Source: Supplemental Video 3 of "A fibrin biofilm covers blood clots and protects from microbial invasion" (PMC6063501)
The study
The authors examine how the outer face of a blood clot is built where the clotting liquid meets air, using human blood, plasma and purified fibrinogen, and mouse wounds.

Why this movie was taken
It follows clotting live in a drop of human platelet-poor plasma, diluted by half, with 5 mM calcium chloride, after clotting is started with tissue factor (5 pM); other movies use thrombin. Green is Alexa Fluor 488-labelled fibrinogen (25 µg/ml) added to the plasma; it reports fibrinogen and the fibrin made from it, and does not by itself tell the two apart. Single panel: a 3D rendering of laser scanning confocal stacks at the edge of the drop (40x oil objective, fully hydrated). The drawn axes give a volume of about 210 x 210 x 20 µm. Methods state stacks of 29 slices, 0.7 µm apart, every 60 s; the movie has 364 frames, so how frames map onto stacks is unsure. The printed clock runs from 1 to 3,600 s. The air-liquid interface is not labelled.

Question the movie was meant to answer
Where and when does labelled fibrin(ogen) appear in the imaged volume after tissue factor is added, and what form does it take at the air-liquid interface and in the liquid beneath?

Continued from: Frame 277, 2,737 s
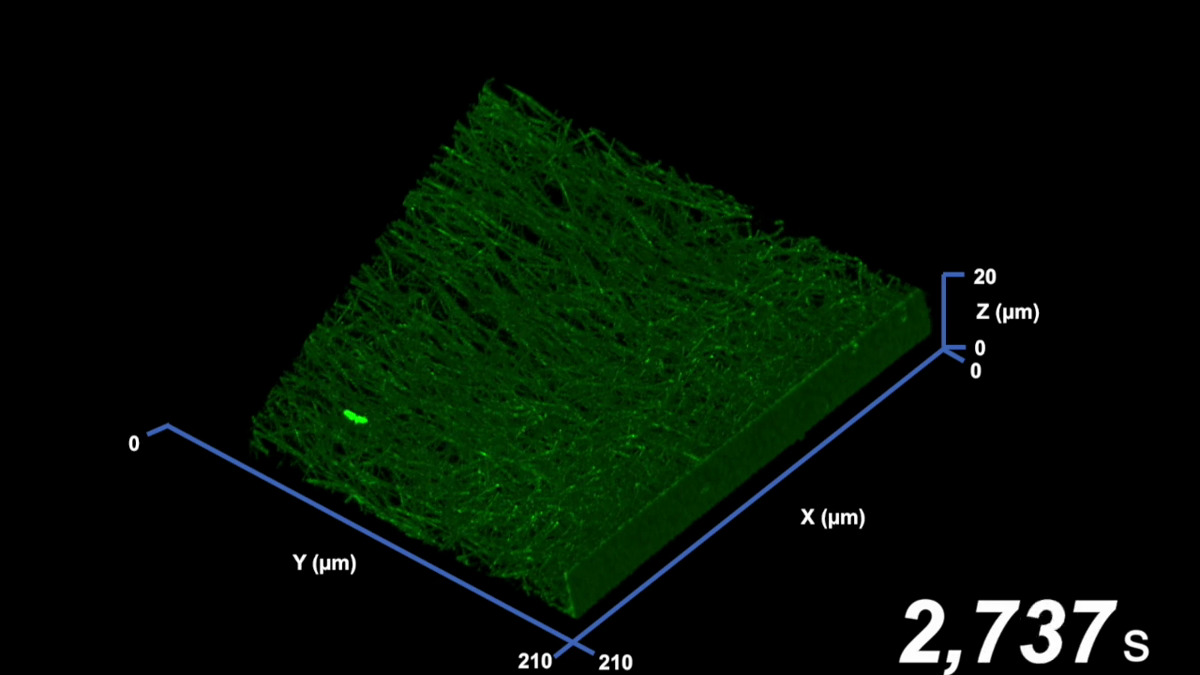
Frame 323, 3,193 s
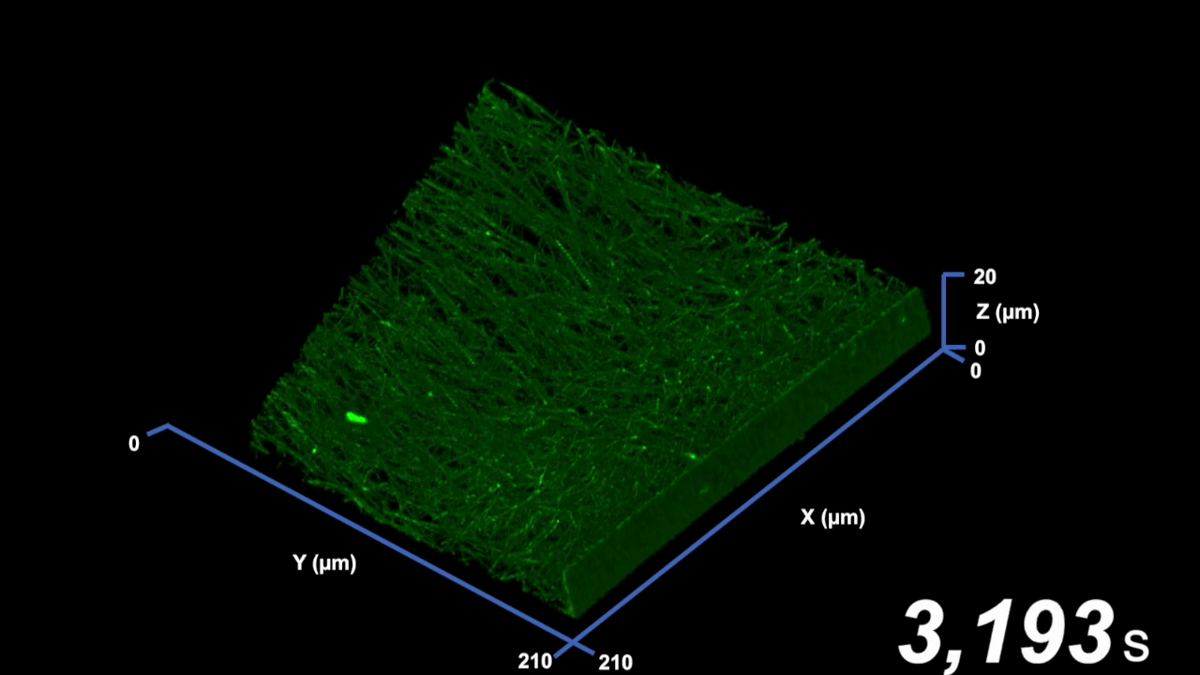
The set fibrin gel probably continues its slow shift relative to the scanned depth, now bringing a new set of structures into view. A compact particle beside the sheet, where only a faint streak lay before, is distinct by about 2,950 s and then strengthens in place. Several small bright points appear among the inner fibres by 3,193 s, while the elongated body holds its place and looks shorter and slightly thinner. Fibre ends and pore outlines differ again, but the broad alignment of bundles persists, so sampling a neighbouring depth explains this better than remodelling. Small aggregates caught in the pores could account for some of the points.

On the sheet, the particles on the rim and at the far corner fade almost completely, having moved inward by about 3 to 4 µm since the plateau began. A separate faint spot lower on the sheet face becomes slightly clearer and stays put. The sheet's upper part thus keeps moving inward over a fixed base, as if the drop surface were flattening or the gel shrinking toward the drop, probably through water loss. The sheet stays continuous and distinct from the fibrous bulk, with no visible lysis nearly an hour after clotting was started.

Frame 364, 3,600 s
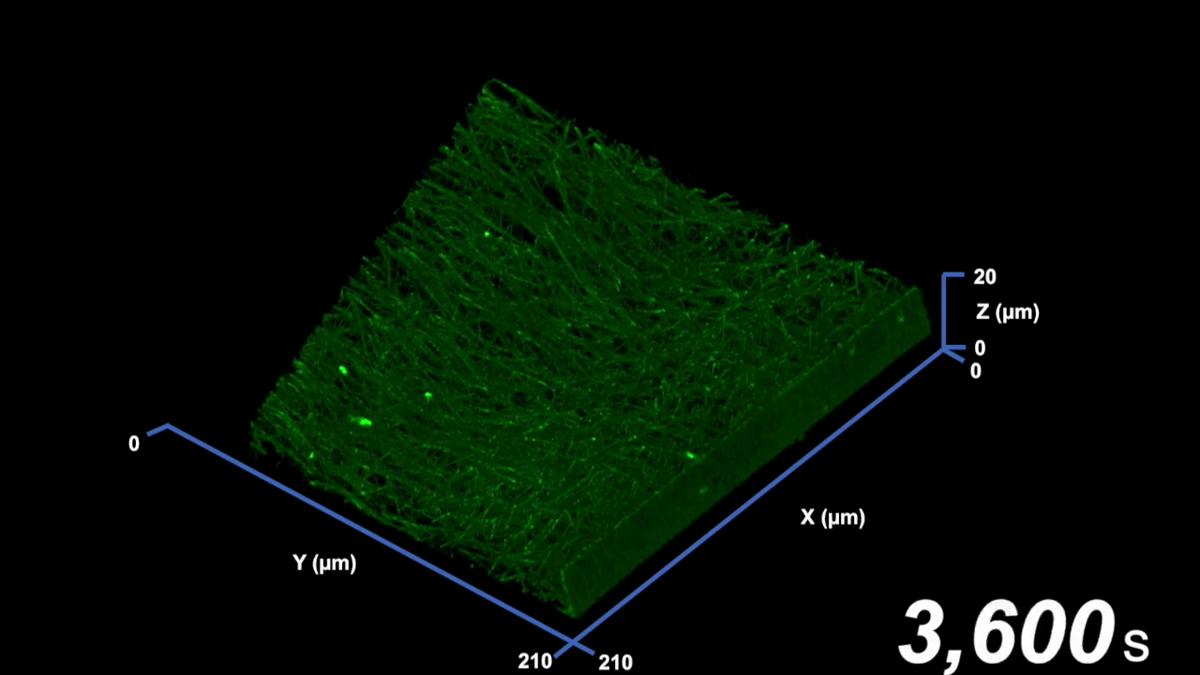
The fibrin gel ends the hour intact and is probably still shifting slightly relative to the scanned depth. The elongated inner body thins from about 3,312 s and is reduced to a compact remnant at its near-side end, as expected if its two parts lie at different depths. A nearby particle has brightened by 3,312 s, a new one appears beyond it by 3,391 s and is bright by 3,461 s, and a third, deeper among the aligned bundles, strengthens until about 3,390 s and then holds. All then stay in place, so the network is holding them. One fading as others brighten again argues against bleaching as the whole cause, although the sheet and the volume as a whole both dim by about 4 to 5%, which bleaching could explain.

The bundles keep their broad alignment and the crossing mesh remains dense, without visible lysis; any late factor XIIIa crosslinking would be unseen. The edge sheet, visible before the bulk network, remains continuous and smooth-faced. Its upper rim now lies about 6 µm farther inward over its fixed base than when the network first formed, a slow one-way lean that fits a drop losing water or a gel shrinking toward it. Labelled fibrin(ogen) thus keeps two forms, a film at the probable air-liquid interface and a fibrous gel beneath, though the label cannot show whether the film is adsorbed fibrinogen or fibrin.

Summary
In recalcified human plasma, tissue factor and factor VIIa lead to thrombin, which converts fibrinogen to fibrin monomers that polymerise into branching fibres. At 1 s, labelled protein forms only a faint, broken band and a few clumps along the drop's edge. The edge then advances about 20 µm, past a speck that stays fixed, and at 279 s a continuous sheet lines it while the liquid still lacks fibres. Short fibres appear at 417 s, after a lag of minutes; in other tissue-factor-triggered plasma much of the fibrin polymerises before thrombin is even measurable [PMC13629324]. They become a dense mesh beside the sheet by 486 s, when the sheet is nearly at its final brightness, and long fibres fill the inner liquid by 566 s. The bulk then reinforces fixed paths in shrinking steps and stops gaining at about 1,010 to 1,080 s, probably as fibrinogen or active thrombin declines. Later its labelled signal dips, rises by about a quarter until about 2,500 s and falls slightly, while particles fade and appear in place. Meanwhile the upper sheet moves about 6 µm inward over a fixed base. There is no visible lysis, and factor XIIIa crosslinking would be invisible.

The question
The movie answers this partly. It shows two forms clearly: a thin, continuous, smooth-faced sheet at the drop's edge, first seen at 279 s, and a fibrous network in the liquid, starting between the scans at 348 and 417 s and spreading inward by 566 s. The 635, 863, 1,815 and 3,600 s frames show both persisting. The volume's other side faces show fibres without a sheet, so this is probably not a rendering effect, and the paper's thrombin movies of plasma and of purified fibrinogen also show the sheet before the fibres. The interface is unmarked, however, and the label cannot tell adsorbed fibrinogen from fibrin. The paper's accumulation movies bear on this: judging by their titles, labelled fibrin monomers in plasma build a continuous sheet, whereas labelled fibrinogen in plasma mostly leaves clumps at the edge, although purified fibrinogen alone slowly forms a sheet. Because soluble fibrinogen looks dark and scans come about every 70 to 80 s, onset times are approximate. Sheet thickness and fibre attachment are unresolved.

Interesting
First, the sheet brightens more than fourfold within one scan interval, precedes visible bulk fibres and is nearly complete while the bulk is still growing; the fibres are then densest beside it. Adsorbed fibrinogen may concentrate substrate and seed polymerisation. The order is fairly certain; seeding is a guess. Covering the drop with oil, or adding hirudin or the polymerisation blocker GPRP, with faster scans, could test this.

Second, inner fibres run nearly at right angles to the edge, whereas those beside the sheet cross at all angles. Aggregates drifting along the same axis before setting, and the edge's outward advance, make flow or stretching likely causes, but neither is proven. Tracking beads in humidified, sealed and evaporating drops could separate them.

Third, the clot keeps deforming after assembly stops. Gel near the sheet is first drawn outward more than gel farther in, and later the upper sheet and particles near it move inward by 3 to 6 µm. Water loss from a drop with a pinned edge, which lowers the contact angle [PMC9682619], or shrinkage of the gel could explain this; focus drift and bleaching alone could not. The movement is clear, its cause uncertain. Beads fixed to the glass and others embedded in the gel, in humidified and dry drops, would test it.

